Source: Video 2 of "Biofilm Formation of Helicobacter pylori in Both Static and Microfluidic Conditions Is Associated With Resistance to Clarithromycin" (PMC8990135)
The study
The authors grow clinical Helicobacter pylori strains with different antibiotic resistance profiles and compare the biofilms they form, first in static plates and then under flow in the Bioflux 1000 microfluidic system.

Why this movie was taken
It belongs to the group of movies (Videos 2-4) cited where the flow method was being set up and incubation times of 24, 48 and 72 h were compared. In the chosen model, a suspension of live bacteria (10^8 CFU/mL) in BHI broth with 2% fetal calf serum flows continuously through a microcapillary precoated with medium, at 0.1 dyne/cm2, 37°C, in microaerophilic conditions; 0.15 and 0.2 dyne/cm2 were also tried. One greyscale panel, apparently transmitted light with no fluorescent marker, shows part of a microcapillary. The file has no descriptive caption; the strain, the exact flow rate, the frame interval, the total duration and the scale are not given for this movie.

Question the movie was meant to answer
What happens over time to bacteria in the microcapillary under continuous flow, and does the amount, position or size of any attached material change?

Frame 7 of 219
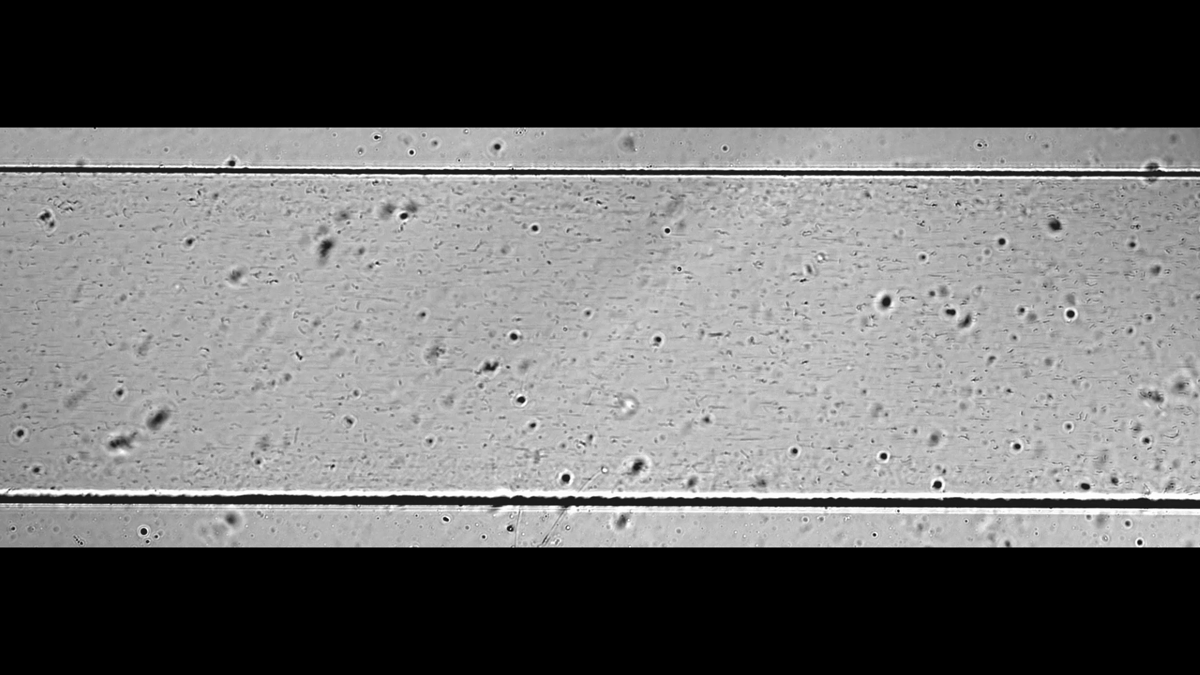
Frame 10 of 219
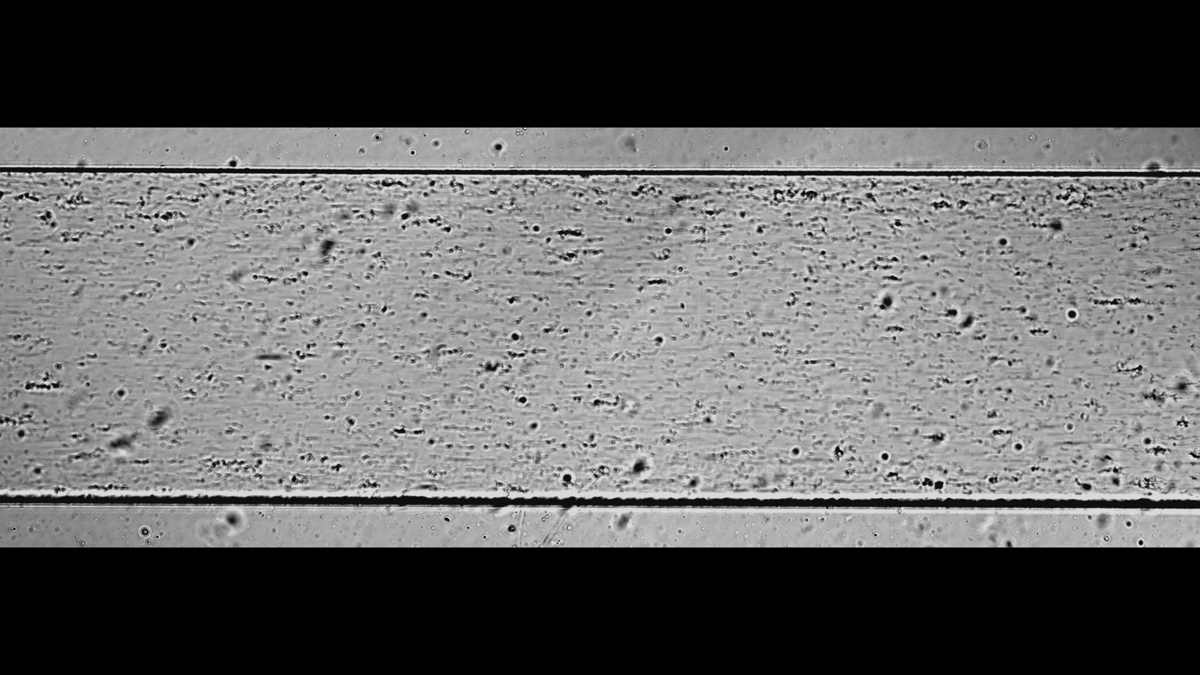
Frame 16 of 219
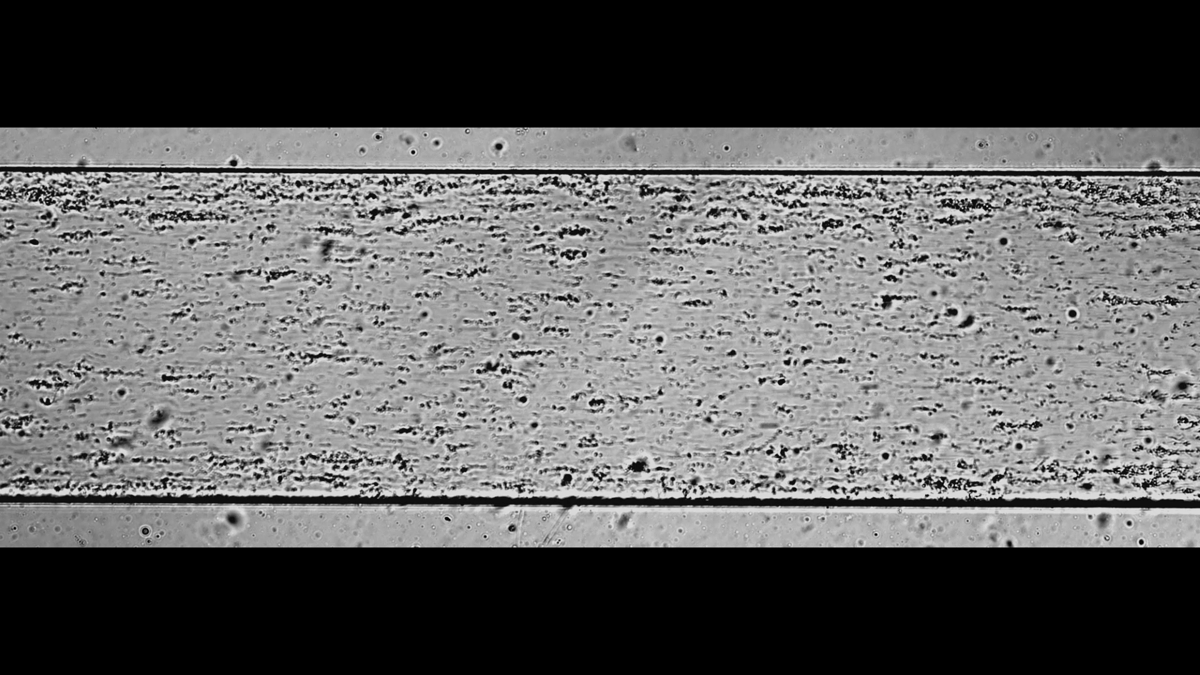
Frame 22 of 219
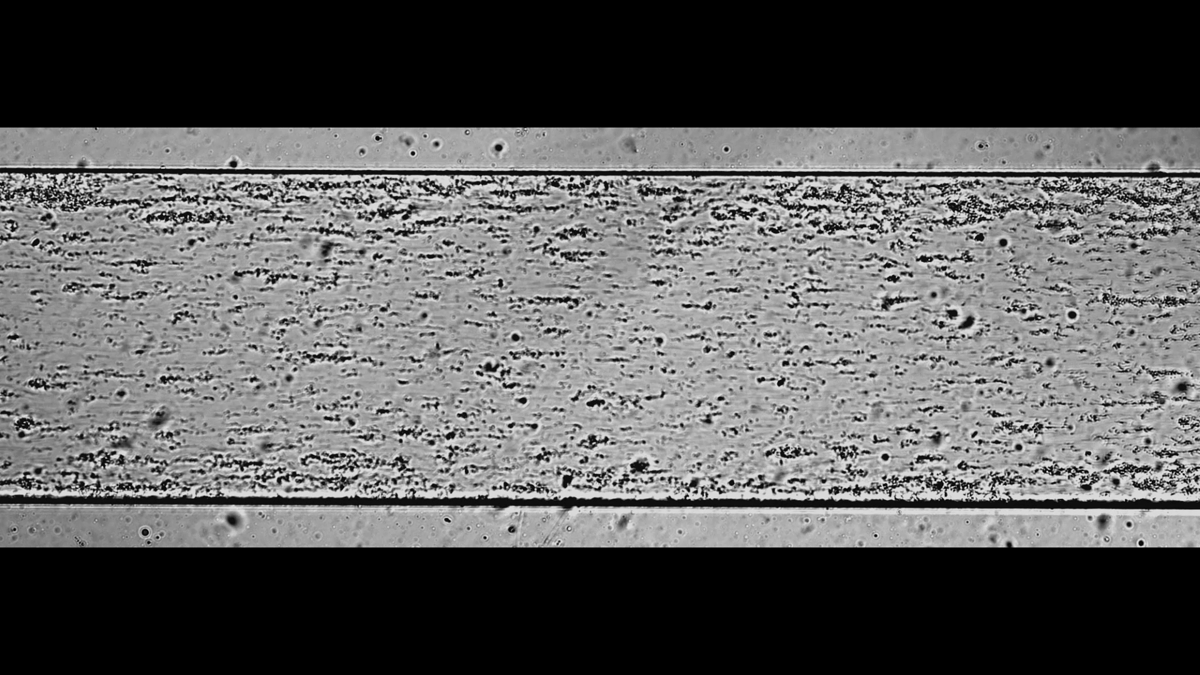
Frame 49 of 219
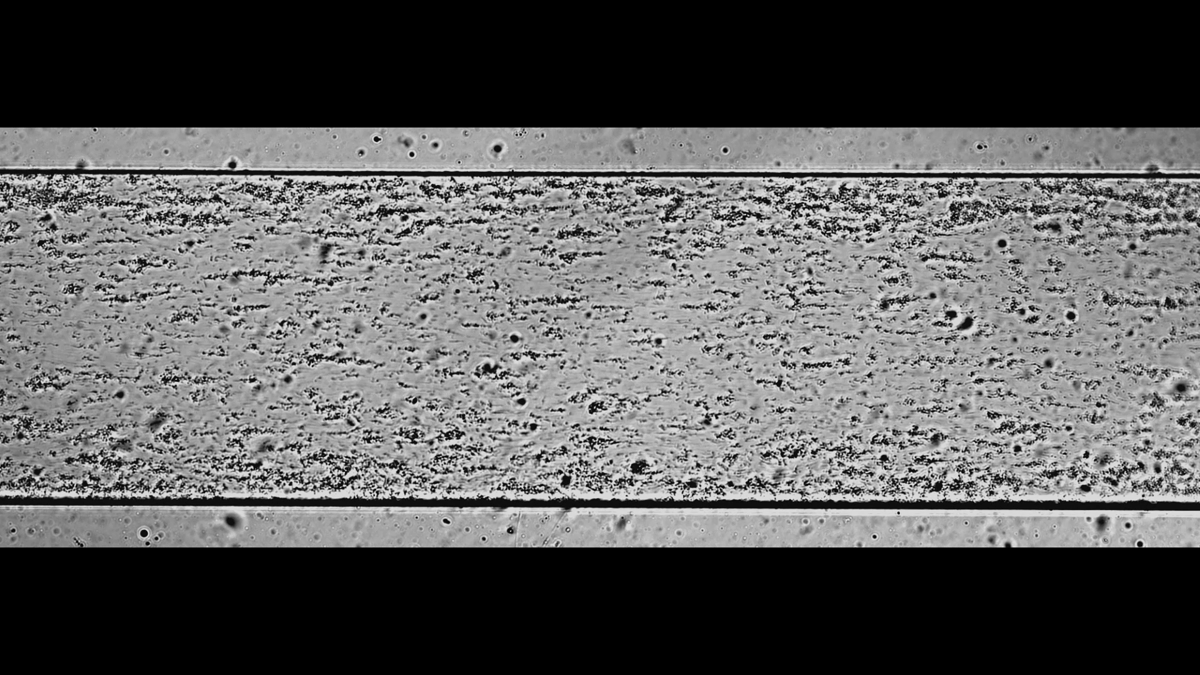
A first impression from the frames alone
Bare floor is colonised quickly at first but hardly at all once it has been stripped. The frames show sparse cells becoming streamwise patches across the channel between frames 7 and 22. After the loss by frame 172, about three times as many frames bring only a few captured groups. The downstream floor cleared near frame 151 is a second case: it stays sparse to frame 169 although biofilm persists upstream. If flow and inoculum were constant, similar refilling would be expected. Inference: the suspension may have run out of adhesive single cells (ageing, coccoid conversion, settling or clumping in the reservoir), the floor may have been conditioned against attachment, or flow may have changed. The background does not explain this asymmetry, and it bears directly on comparing 24, 48 and 72 h.

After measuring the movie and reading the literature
Torn-away Helicobacter layer is not replaced
In three of three long flow recordings Helicobacter covers a bare channel floor within a few images but does not re-cover it after the layer tears away late in the recording, and the settling of new cells had already slowed before the loss, clearly in one recording and partly in two.

What causes the bare floor to stay bare is untested: there is no flow log, no count of cells in the inlet well, and no run of fresh cells through a used channel.

What is seen is simple. Helicobacter carried into a narrow channel attach as single cells and become streamwise patches within a few images. Dark area in this movie goes from 4.8% to 21.6% in five images and levels off. Between images 56 and 57 most of it is lost, and the floor gains only about half a point in the remaining images. Videos 3 and 4 do the same, so 3 of 3 movies with bacteria in the flow lose the layer in one interval and do not refill. Attachment after the loss is about 2% of the first fill in each. Video 1, flow without bacteria, never fills. Debris outside the channel looks the same across the loss, so a sudden focus change is not the reason; slow drift makes the comparison approximate.

Does the loss cause the failure? Not alone. Attachment had already fallen, to 8%, 5% and 27% of its first value in Videos 2, 3 and 4. This is clear in Video 3 and partial in the others. Two earlier holes, one in Video 2 and one in Video 3, also did not refill, although the first was watched for only six images. Surviving wall patches barely grow in 3 of 3.

Several measurements go the other way. The rate drops again at the loss, 5-fold in Video 2 and 14-fold in Video 4. Video 4 kept gaining cover to about image 40. In Video 2 the downstream rate rose again before the loss, and Video 3's centre gained cover over images 20-31. Streaks that I read as moving cells decline in Video 3, but unevenly, with rebounds at images 28 and 32; they can only be compared before and after in Video 2 and fail in Video 4.

A fading supply of sticking cells is the best account, at about even odds. A single 1 mL load and clumping within an hour make settling or clumping plausible; unstirred mammalian cells do settle. A flow change or a conditioned floor remain live.

The paper reports the detachment and rejects 48 and 72 h for it. Sudden loss with or without regrowth is known in S. aureus under flow (PMC12844980). What is left is a modest caution: late in these recordings the channel is no longer being seeded as it was at the start.

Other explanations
1. Flow changed (stopped, rose, bubble, or the 1 mL load ran low) at or before the loss: about 25%. For: one-interval losses at images 57, 59 and 63, and the extra rate drop at the loss in Videos 2 and 4. Against: clumps still arrive after the loss (Video 2 near 65 and 70-71), and Video 3's hole at image 32 did not refill long before the loss. No flow log: untested.
2. Floor conditioned against attachment: about 15%. For: cell components halved E. coli adhesion (PMC6604997); it also fits the extra drop on newly bared floor. Against: surviving patches also barely grow, 3 of 3. Untested.
3. Blocking by attached cells: explains part of the early plateau, not the lack of refill. About 5% as sole cause.
4. Focus hiding cells: about 5%. No focus change across the loss in 3 of 3, but slow drift remains.
5. Frozen or spliced footage: rejected; later images differ, apart from a few near-duplicate pairs.

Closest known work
Nearest: PMC12844980 (opened, passages): S. aureus in BioFlux grows, is suddenly lost, and in some conditions regrows, with regrowth suppressed at intermediate shear. Same loss, and missing regrowth already described; differs in using cell-free medium over 10 h, with growth by division.
PMC8990135 (source, opened, passages): same movies; reports detachment only.
PMC7400106 (opened, passages): E. coli adhesion from a flowing suspension slows by 55% on average after 5-9 min; minutes, no stripping.
PMC9994697 (opened, passages): unstirred mammalian cells lose over half their suspended concentration in 120 min; an analogue for a possible cause.
PMC6604997 (opened, passages): conditioning lowers adhesion; supports a rival.
PMC5460265 (opened, passages): a bubble removes biofilm; few cells can regrow it.
Left as new: only that H. pylori fed continuously did not refill bared floor, 3 of 3 movies.

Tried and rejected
Texture-threshold coverage saturated (to 99.8% in Video 4); replaced by dark pixels. Autocorrelation streak test was weak; the line ratio is usable in Video 3, before/after only in Video 2, and fails in Video 4. My first version said streaks fade by image 20-24 and stay absent; a check gives 1.78 at 28 and 1.47 at 32, so that is withdrawn. My first version also put attachment as faded before the loss without counting; it is clear in 1 of 3 and partial in 2. A reservoir-emptying time was not claimed: no channel dimensions found. Searches in checks gave analogues only.

